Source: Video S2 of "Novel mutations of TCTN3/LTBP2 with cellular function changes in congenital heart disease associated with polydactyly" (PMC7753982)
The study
The authors sequenced the exome of a child with complex congenital heart disease and polydactyly, used CRISPR/Cas9 to put point mutations found in LTBP2 (c.2206G>A) or TCTN3 (c.1268G>A) separately into human pluripotent stem cells (line WA26), and differentiated mutant and wild-type cells into cardiomyocytes with a commercial kit.

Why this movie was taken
It is one of a set used to look at contraction of the differentiated cultures. Videos S1 and S2 are cited together for day 9 of differentiation, comparing wild-type with LTBP2-mutant cells. The caption does not say which is which; by order of citation this may be the LTBP2 mutant, but that is unsure. Single panel, apparently transmitted light of a living culture; no fluorescent marker is mentioned, and the yellow-brown tint is not described as a reporter. The frames carry no label, clock or scale bar; frame interval, playback speed and magnification are not given.

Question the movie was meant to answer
Do the cells in this culture contract at this stage, and if so where, how often and how strongly?

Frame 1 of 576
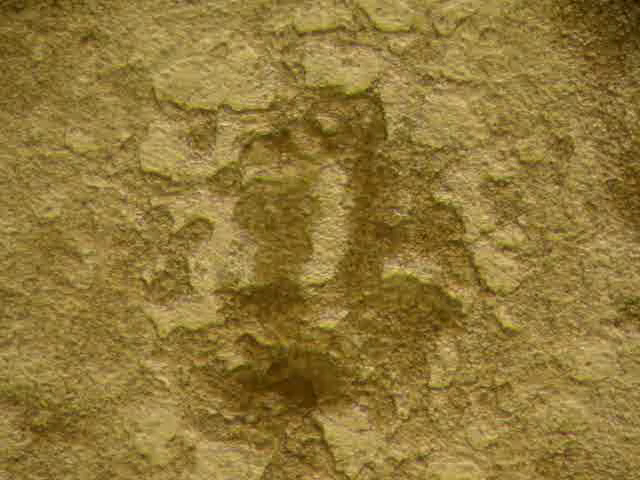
This culture is a sheet of human pluripotent stem cells nine days into cardiac differentiation, when such cultures commonly begin to beat. In cardiomyocytes generally, spontaneous depolarisation opens calcium channels, the sarcoplasmic reticulum adds more calcium, and sarcomeres shorten; gap junctions pass the excitation on, so connected cells pull together, and calcium removal lets them relax. The movie asks whether that machinery works here, and how often and how strongly. The cells may carry the LTBP2 mutation, though the genotype of this clip is unsure. LTBP2 is a secreted matrix protein associated with fibrillin microfibrils, so a mutation could plausibly act through matrix or differentiation as well as on contraction itself.

The cells have already organised unevenly. In the centre they are heaped into thick, light-blocking cords that join into a branching network around thinner, brighter patches, while the surrounding layer is flatter and nearly continuous. Such ridges are often where cardiomyocytes gather and condense, so the cords are probably the best candidates for beating tissue, but without a marker they could equally be non-cardiac cells or piled-up debris. One still frame cannot show contraction; rhythmic shortening of the cords, with neighbouring tissue tugged and recoiling, would.

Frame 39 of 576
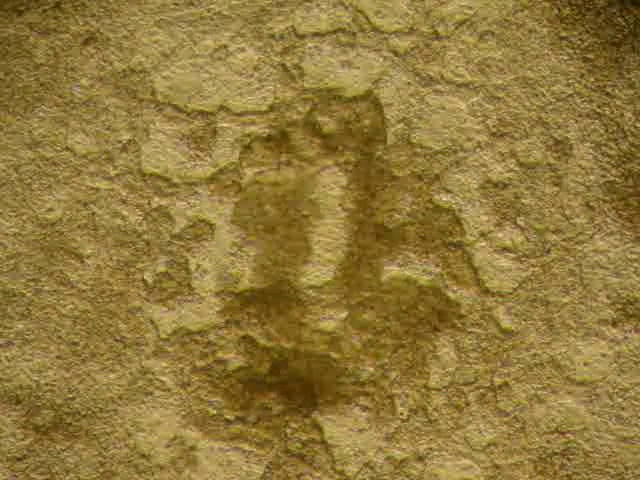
The central tissue finishes relaxing from a beat that began before the recording, then rests. In the first few frames the left cord, the dark tissue at its base and the sheet just above the arch slide back to positions they then keep, a small movement that is nearly over by about frame 8. A quick settling shared by attached structures while the outer sheet stays put fits cardiomyocytes clearing calcium, so that sarcomeres lengthen and stretched neighbours recoil.

From then on the two central cords keep their spacing and the thin strip between them neither narrows nor reopens. The cords turn softer while the flat sheet turns crisper and the whole field changes scale slightly, which is a refocus from the thick tissue to the thin layer and not a shape change. The tissue is therefore probably between excitations, with calcium low. One tail of a beat gives no interval, and it says nothing yet about LTBP2.

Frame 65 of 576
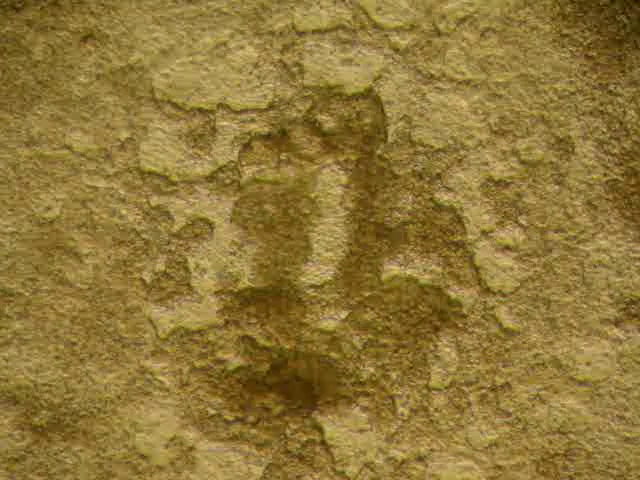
The tissue stays at rest, with no contraction cycle in this stretch. Relative to the surrounding sheet, the two central cords keep their distance and the strip of thin tissue between them keeps its width. The upper cord and nearby edges do sit slightly higher by the end, but the whole field shifts and changes scale with them as the cords come back into focus, so this is refocusing and not a pull.

The unchanged network suggests that the cords are stably attached to each other and to the sheet, without slow compaction or detachment. Any cardiomyocytes here are probably between excitations, with calcium low and sarcomeres relaxed, after the relaxation that opened the movie. The pause argues against rapid beating, but a slow pacemaker whose cells drift gradually toward threshold would look just like this, so it is not evidence that the cells cannot contract.

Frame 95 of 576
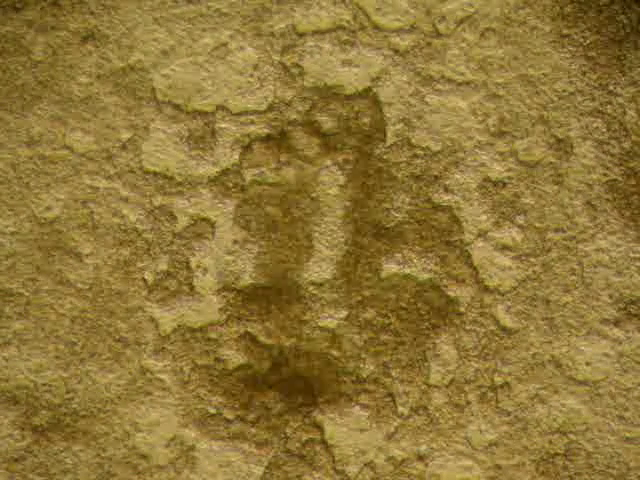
The central tissue contracts in the last third of this stretch, after resting until about frame 76. The first movement is beneath the dark mass at the bottom of the network, where the tissue draws together slightly. The right-hand tissue and right cord are then pulled down toward the mass, most strongly near frame 90. After that the right cord's inner edge swings toward the left cord and the thin strip between them narrows by about an eighth. By the end the left cord and the sheet beside it are also moving inward, while the outermost sheet stays put.

The staggered order is what a spreading excitation would give: cells near the mass probably reached threshold first, and gap junctions passed the signal upward, each region shortening and tugging its neighbours in turn. Movement alone cannot show the electrical wave, since passive stretch spreads too. Relaxation has not followed yet, and one beat gives neither a rate nor a genotype effect.

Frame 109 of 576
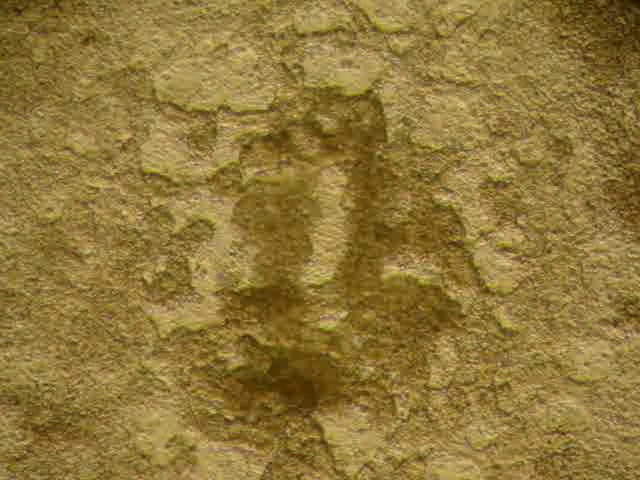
The central tissue completes its beat: the pull crosses the network in the first few frames and then relaxes. The left cord and the dark tissue at its base are drawn up toward the strip, furthest at about frame 98. The arch and the sheet just above it are pulled toward each other almost last, near frames 98 to 103. The right cord, which moved first, is already easing back by then. By frame 109 the strip has reopened to its resting width and most of the displacement is gone.

This order suggests that the upper tissue is excited and shortens after the lower and right-hand tissue, and is not merely dragged with it. The return fits calcium going back into the sarcoplasmic reticulum and out of the cells, with elastic recoil of the stretched sheet restoring length. The rounded left margin and softer grain at the end are a refocus and do not mark lasting shape change. The beat is small but involves the whole central network; the side regions of the sheet do not follow.

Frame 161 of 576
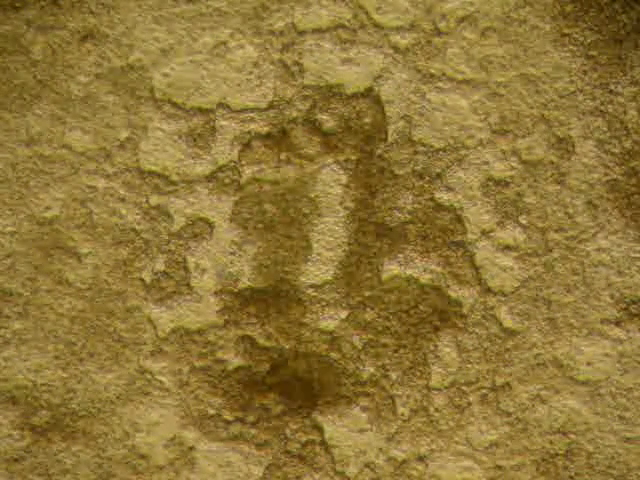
The tissue rests through this longer stretch, after the last trace of relaxation. The two central cords keep their spacing, the thin strip between them holds its width, and neither the dark mass nor the sheet beside it is drawn in. The flat sheet is crisp and the cords are soft near frame 120, then the reverse, as focus moves back to the thick tissue; the attachments do not shift relative to each other while this happens.

For beating tissue this is the quiet phase: calcium low, sarcomeres relaxed, and pacemaker cells probably drifting back toward threshold through slow inward currents. The return to the same outline means that the earlier contraction left no lasting compaction, as expected from a reversible twitch in a well-anchored sheet. The length of the rest shows that the tissue does not fire rapidly, but without a frame rate it cannot be turned into seconds, and it does not show an LTBP2 effect.

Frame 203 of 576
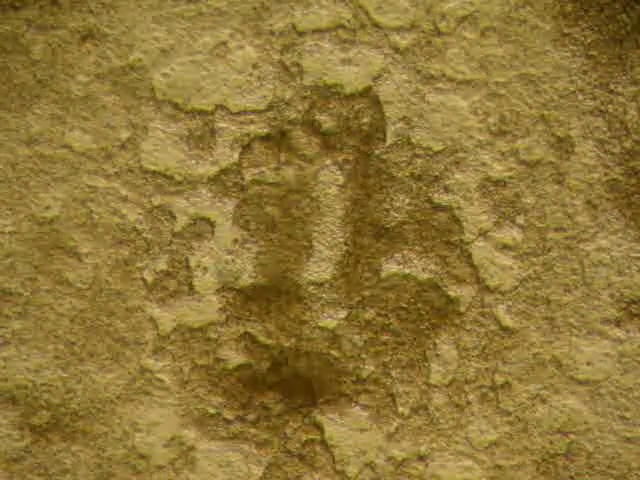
The central tissue contracts again after resting until about frame 184, and repeats the earlier sequence closely. Tissue beneath the dark mass moves first, then the right-hand tissue and right cord are pulled toward it, most strongly near frame 197. The right cord's inner edge next swings toward the left cord, narrowing the thin strip by about an eighth. At the end the left cord and the sheet on its outer side are being drawn inward while the outermost sheet stays put.

The pull begins about 108 frames after the one before it, in the same place and in the same order. That recurrence favours a stable group of pacemaker-like cardiomyocytes near the mass, which depolarise spontaneously and recruit coupled cells above them, over isolated twitches. Movement crossing the network over roughly 20 frames is too ordered for slow compaction or migration. The upper tissue has still to move most, and one interval does not prove a steady rhythm or any LTBP2 effect.

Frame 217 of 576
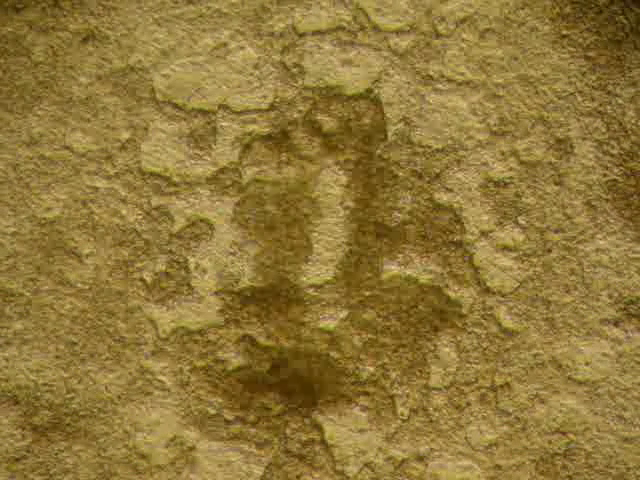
The central tissue completes this beat and relaxes by the end of the stretch. The pull is still spreading at first: the left cord and the dark tissue at its base are drawn up toward the strip, and the arch and the sheet just above it close toward each other, greatest near frames 206 to 209. The right cord has already begun to ease back. All of them then return together, leaving only a trace of displacement in the left cord and its base at frame 217.

Late shortening near the arch and early release on the right again fit excitation that travels from the lower tissue upward, with each region clearing its own calcium in turn. Sarcomeres then lengthen and the stretched cells and matrix spring back. The whole cycle takes about 30 frames, far less than the rest before it, so the tissue spends most of its time relaxed. The outermost sheet does not take part. Softer cords at the end reflect the start of another refocus, and no LTBP2 effect can be read.

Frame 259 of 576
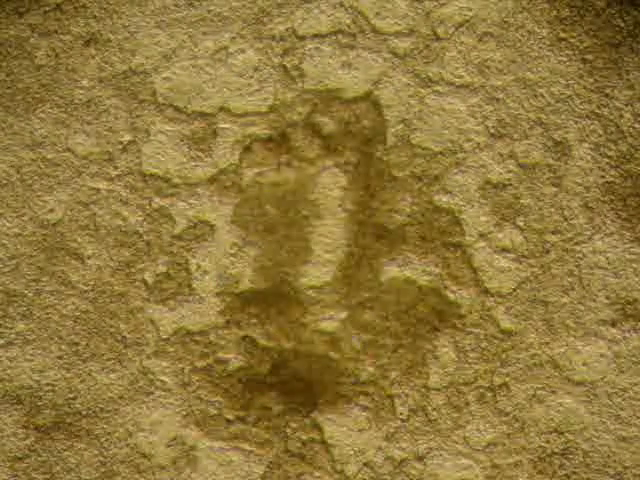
The central cords stay at rest through this stretch once the last trace of relaxation has gone. The thin strip between them keeps its width, the upper arch of thick tissue keeps its attachment to the sheet, and the sheet beside the cords is neither drawn in nor released. The cords lose their surface grain while the flat sheet becomes crisper, so the focal plane is moving toward the thin layer and the tissue itself is not flattening.

The two beats so far began about 108 frames apart, so a long quiet phase is what a slow, spontaneous pacemaker would give: cytosolic calcium low, sarcomeres relaxed, and membranes drifting gradually toward threshold. A third pull starting just before frame 300 would support a regular rhythm. If none came, irregular firing would be more likely. Neither outcome alone would show an effect of LTBP2.

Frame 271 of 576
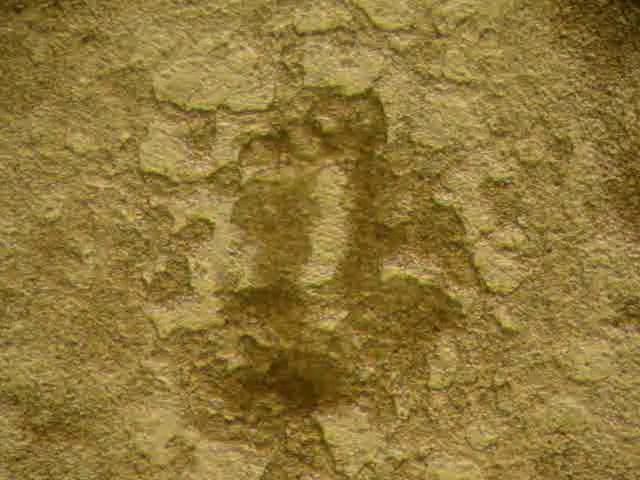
The central cords remain relaxed, with no new beat. The strip between them neither narrows nor reopens, and the mass below keeps its outline. The upper arch and the sheet border above it end slightly higher, but the rest of the field moves and changes scale with them as the thick tissue comes back into focus, so no part of the network is pulled against another.

This is still the quiet phase that a pacemaker firing about every 108 frames would leave. Its cells are probably depolarising slowly toward threshold while the rest of the coupled tissue waits with calcium low. The stillness therefore agrees with the rhythm of the first two beats but does not test it, because the next beat is not due within this interval. It gives no evidence about the strength of contraction or about LTBP2.

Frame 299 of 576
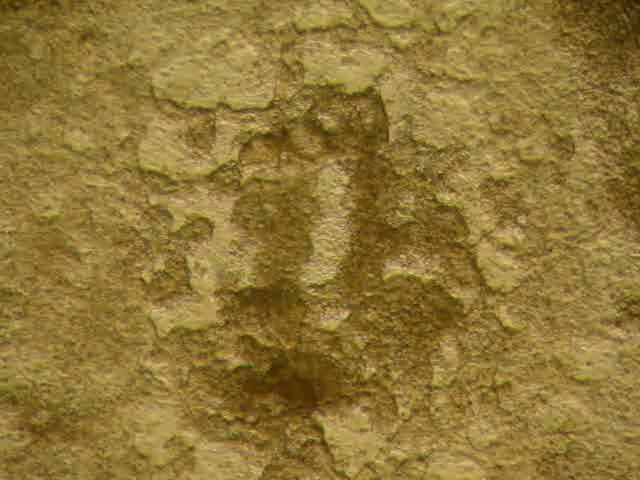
The central tissue begins a third contraction in the last few frames, after resting until about frame 294. This one starts in a different place: at the far border of the right-hand tissue, where cells draw together, and the right cord and the arch's outer margin are pulled outward, away from the left cord. The sheet on the left barely moves, and the tissue beneath the dark mass, which led the first two beats, is only beginning to follow.

Opposing pieces closing on the far border while the cord is tugged toward it mark that border as the likely force source, with the cord carried passively. The right-hand tissue probably contains cardiomyocytes able to pace, or the excitation entered from cells beyond it. The start falls about 110 frames after the previous one, so timing is kept although the leading site has changed. Competing pacemaker groups of similar rate would explain this, but movement alone cannot show which cells fired first.

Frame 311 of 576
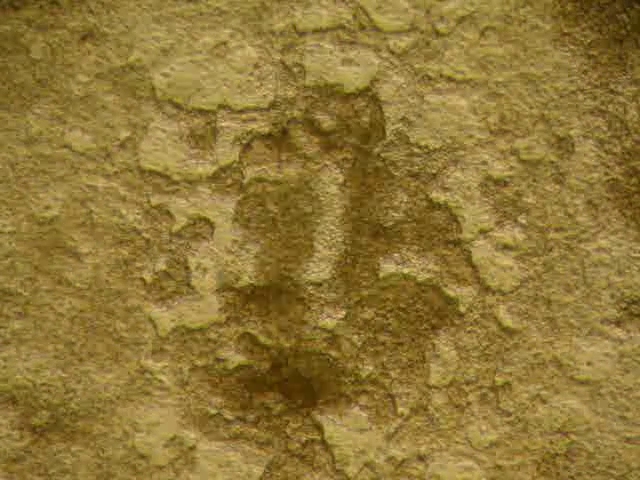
The third contraction spreads across the central tissue, and the pull reverses direction as it goes. The right cord is first drawn farther outward, to its limit near frame 303. Shortening then passes to the tissue near and above the arch and to the mass below, and by about frame 306 to the cords themselves. The right cord's inner edge swings back through its resting position toward the left cord, and the strip narrows by about an eighth by frame 311. The left cord moves toward it until about frame 309, then begins to be pulled back toward the sheet on its own side.

Such a reversal is expected when one region shortens before another: the right cord is stretched toward the early side, then hauled back by cells activated later. Both positions are therefore parts of one beat, and neither is rest. The sequence fits excitation crossing from the right-hand tissue toward the left through coupled cardiomyocytes. Relaxation is not yet visible, and no LTBP2 effect can be inferred.

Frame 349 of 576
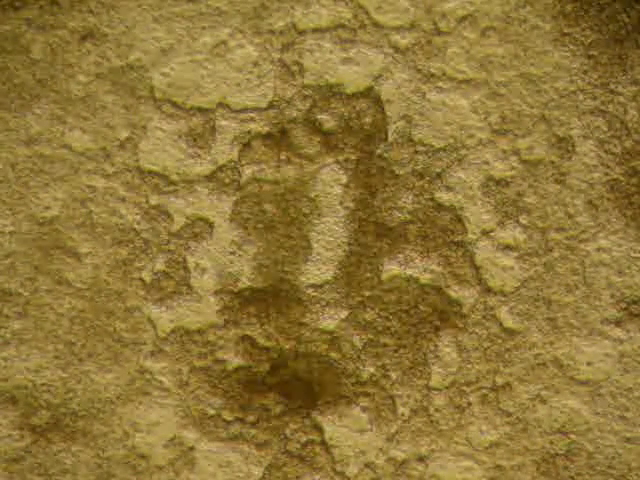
The central tissue reaches full contraction and then relaxes, completing the third beat. The pull peaks near frame 314, when the left cord's outer neighbours and the dark tissue at its base are also drawn toward the centre. The right cord's inner edge then eases away and the thin strip reopens, and by about frame 327 all of these structures are back in place. A return shared by attached structures, while the outermost sheet stays still, fits falling calcium releasing the sarcomeres and stretched cells and matrix springing back.

The left side is drawn in last, which agrees with a beat that began in the right-hand tissue and crossed the network. The outline then holds steady to the end, so the cells are probably between excitations again. The pulls near frames 96, 204 and 314 are almost equally spaced, which favours a slow, regular pacemaker; the next would be due near frame 420. Nothing here tests an LTBP2 effect.

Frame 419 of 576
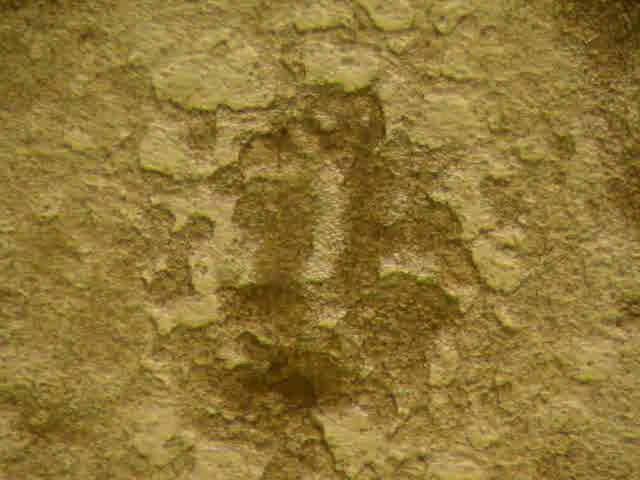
The central tissue contracts again at the end of this stretch, after holding its resting shape until about frame 401. Two places now move almost together: the tissue beneath the dark mass, which led the first beats, and the far border of the right-hand tissue, which led the third. The right cord is tugged outward at about frame 410, then swings back toward the left cord, and the strip between them narrows by about an eighth by frame 419. The left cord, its base and the sheet beside it are drawn inward as well, while the outermost sheet stays put.

This fourth pull falls where the spacing of those near frames 96, 204 and 314 predicted, so slow, regular, spontaneous pacing is well supported. Nearly simultaneous starts would follow if two groups with similar rates fired close together and their waves met, although an unseen common source could feed both. Strength is much as before. Recoil is yet to be seen, and this shows no LTBP2 effect.

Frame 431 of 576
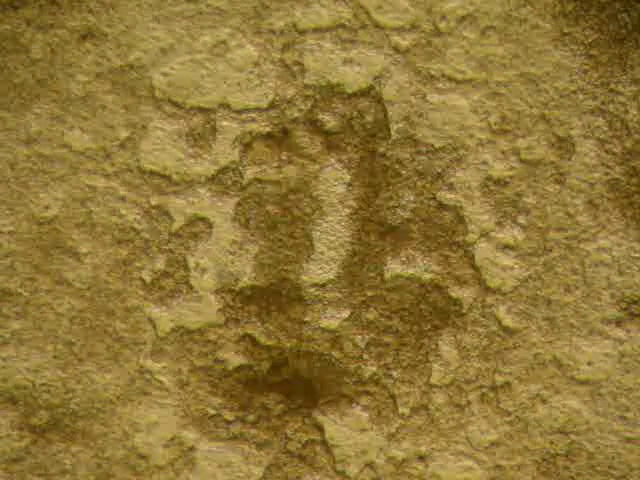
The central tissue starts to relax, but a new pull arrives before it is back at rest. The cords stay drawn together until about frame 422. The strip then reopens, but the right cord does not stop at its resting position: it is carried beyond it, outward, as tissue at the far border of the right-hand side draws together, most strongly near frames 424 to 428. The left cord and the dark tissue at its base are still partly pulled in.

The outward position at frame 431 is therefore probably the first phase of another contraction, not complete relaxation, because the earlier beats that led from this border began with the same tug. Calcium release has probably begun again on the right while cells on the left are still clearing theirs. The left side peaks at about frame 423, just as the right begins to shorten once more, so a wave circling back into recovered tissue could re-excite it; an early extra discharge of local pacemaker cells is an equally good guess.

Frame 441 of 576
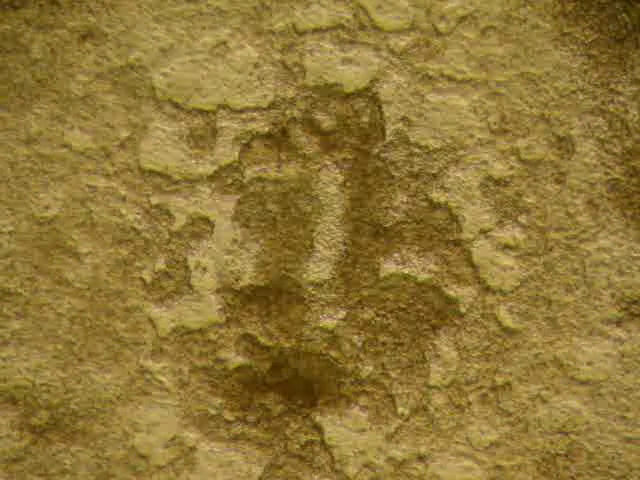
The central tissue contracts fully a second time, peaking at the end of this stretch only about 23 frames after the previous peak. It starts from the outward-tugged position: shortening passes from the right-hand border to the arch and the tissue above it, then to the cords. The right cord's inner edge swings through its resting place toward the left cord and the thin strip narrows as much as before. The left cord is pulled toward the strip until about frame 440, and the sheet beside it is drawn inward too.

The pull is at least as large as the regular beats although it began before relaxation was complete, so the cells had recovered enough calcium and excitability to shorten well. The same right-to-left order suggests that the right-hand tissue led it. As the earlier beats were about 108 frames apart with true rests between, this is best read as an extra, early beat and not as the normal rhythm. Movement says nothing about LTBP2.

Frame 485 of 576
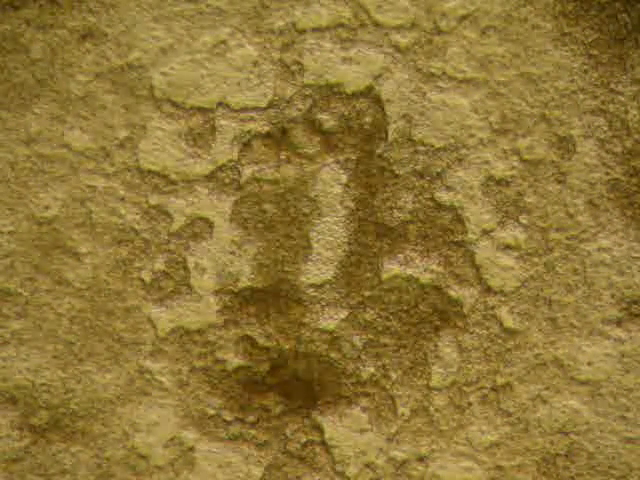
The central tissue finishes the extra beat, relaxes and then rests. The pull stays near its greatest until about frame 446, with the sheet beside the left cord among the last parts drawn in. The right cord's inner edge then eases back, the arch's outer margin and the right-hand tissue's far border return outward, and the strip reopens. Nearly everything is back in its resting place by about frame 460. Falling calcium and elastic recoil probably drive this return, as in the earlier beats, and this time the right cord settles at rest without being carried beyond it.

No third close beat follows by frame 485, although another spacing of about 23 frames would have brought a peak near 467. Whatever caused the early beat therefore ended after one extra cycle: a circling wave may have met tissue that had not recovered, or a triggered discharge may simply not have repeated. The outermost sheet remains still, and no LTBP2 effect can be inferred.

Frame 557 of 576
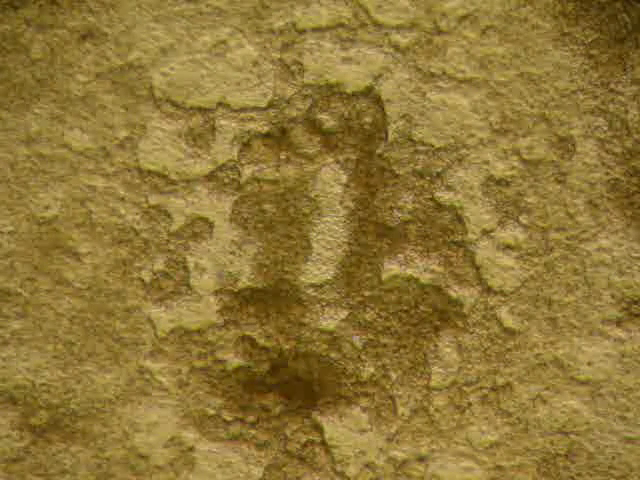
The central tissue rests through this whole stretch. The strip between the cords keeps its width, and the arch, the right-hand tissue and the tissue beneath the dark mass hold their positions. Regular beats had started about 108 frames apart, so one would have been due near frame 510 if the underlying rhythm had ignored the extra beat, and near frame 530 if that beat had reset it. Neither appears.

The pause after the early beat is therefore longer than the usual rest. In pacemaker tissue generally, an unscheduled excitation can reset the clock and briefly suppress automatic firing, partly through extra sodium and calcium loading and the pumps that remove it; that is a plausible reading here but not one this movie can test. A failed discharge or blocked conduction would look the same. The resting outline is unchanged, so the quiet is not due to detachment or damage, and it gives no evidence of an LTBP2 effect.

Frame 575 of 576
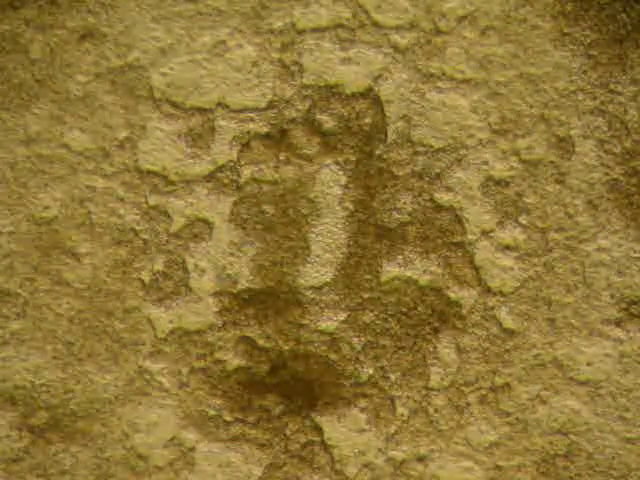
A further contraction begins just before the movie ends, after the tissue has rested until about frame 565. It starts beneath the dark mass at the bottom of the network, the place that led the first two beats. The tissue there draws together slightly, and by frame 575 both cords, the right-hand tissue and the lower end of the strip are being pulled down toward it. The strip has not yet narrowed and the sheet beside the left cord has not moved, as expected so early in a beat.

The lower group of cardiomyocytes has probably reached threshold again and is starting to recruit the coupled tissue above it. The start comes roughly 140 frames after the extra beat began, against about 108 between regular beats, so spontaneous pacing resumes after a lengthened pause. The recording stops before the wave crosses the network, so size and relaxation are unknown. Without a frame rate, a calcium or cardiac marker, or a known genotype, neither beats per minute nor an LTBP2 effect can be concluded.

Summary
This day-9 culture is an adherent sheet whose thick central network beats slowly and mostly regularly. In cardiomyocytes generally, calcium release shortens sarcomeres, gap junctions spread excitation, and calcium removal plus elastic recoil restores length. The movie opens on the end of one relaxation. Full contractions then peak near frames 97, 205, 314, 420 and 443, and another begins at about 565 and is cut off. The first four begin about 108 frames apart, each lasting about 30 frames. The fifth is an early extra beat, starting before the fourth has fully relaxed, and a pause of roughly 140 frames follows from its start.

Each beat is staggered across the tissue. The first, second and last begin beneath the dark mass and spread upward; the third begins at the far border of the right-hand tissue and crosses toward the left cord; the fourth begins at both places almost together; the fifth leads from the right-hand border. In the beats that lead from this border the right cord is tugged outward before it swings inward, so neither position is rest. The network returns to the same outline each time. Changes in grain are refocusing, not tissue change.

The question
The movie answers yes: the culture contracts. The movement occupies the central network and the sheet next to it, and reaches the upper and lower edges of the view; sheet toward the two sides stays nearly still. It is small: the strip between the cords narrows by about an eighth. The usual interval is about 108 frames, with one extra beat and one long pause; if the file plays at 30 frames per second, which is not stated, that is about 17 beats per minute. Video S1, cited with this movie, beats about every 55 of its own frames with its whole field moving. The difference cannot be assigned to LTBP2, because frame rates, magnification, field choice and genotype are not known, and displacement does not measure force.

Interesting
First, two sites take turns leading the beat, which suggests competing pacemaker groups of similar rate. Confidence in the two starting places is high, in their being pacemakers moderate, since excitation could arrive from outside the view. Voltage or calcium imaging would show where it starts.

Second, the extra beat begins on the right just as the left side reaches its peak. A wave circling back could cause this, as could a triggered discharge. Confidence in the extra beat is high, in its cause low. Optical mapping would show a closed circuit or a new focus, and repeated recordings beside isogenic wild-type cells would test whether such beats depend on LTBP2.

Third, tissue is stretched by early neighbours before it shortens itself, so poor synchrony probably wastes some of the force. Confidence is moderate. Pacing from one side with traction-force microscopy, then staining for troponin, connexin 43, fibrillin and LTBP2, could separate slow conduction from altered matrix stiffness.

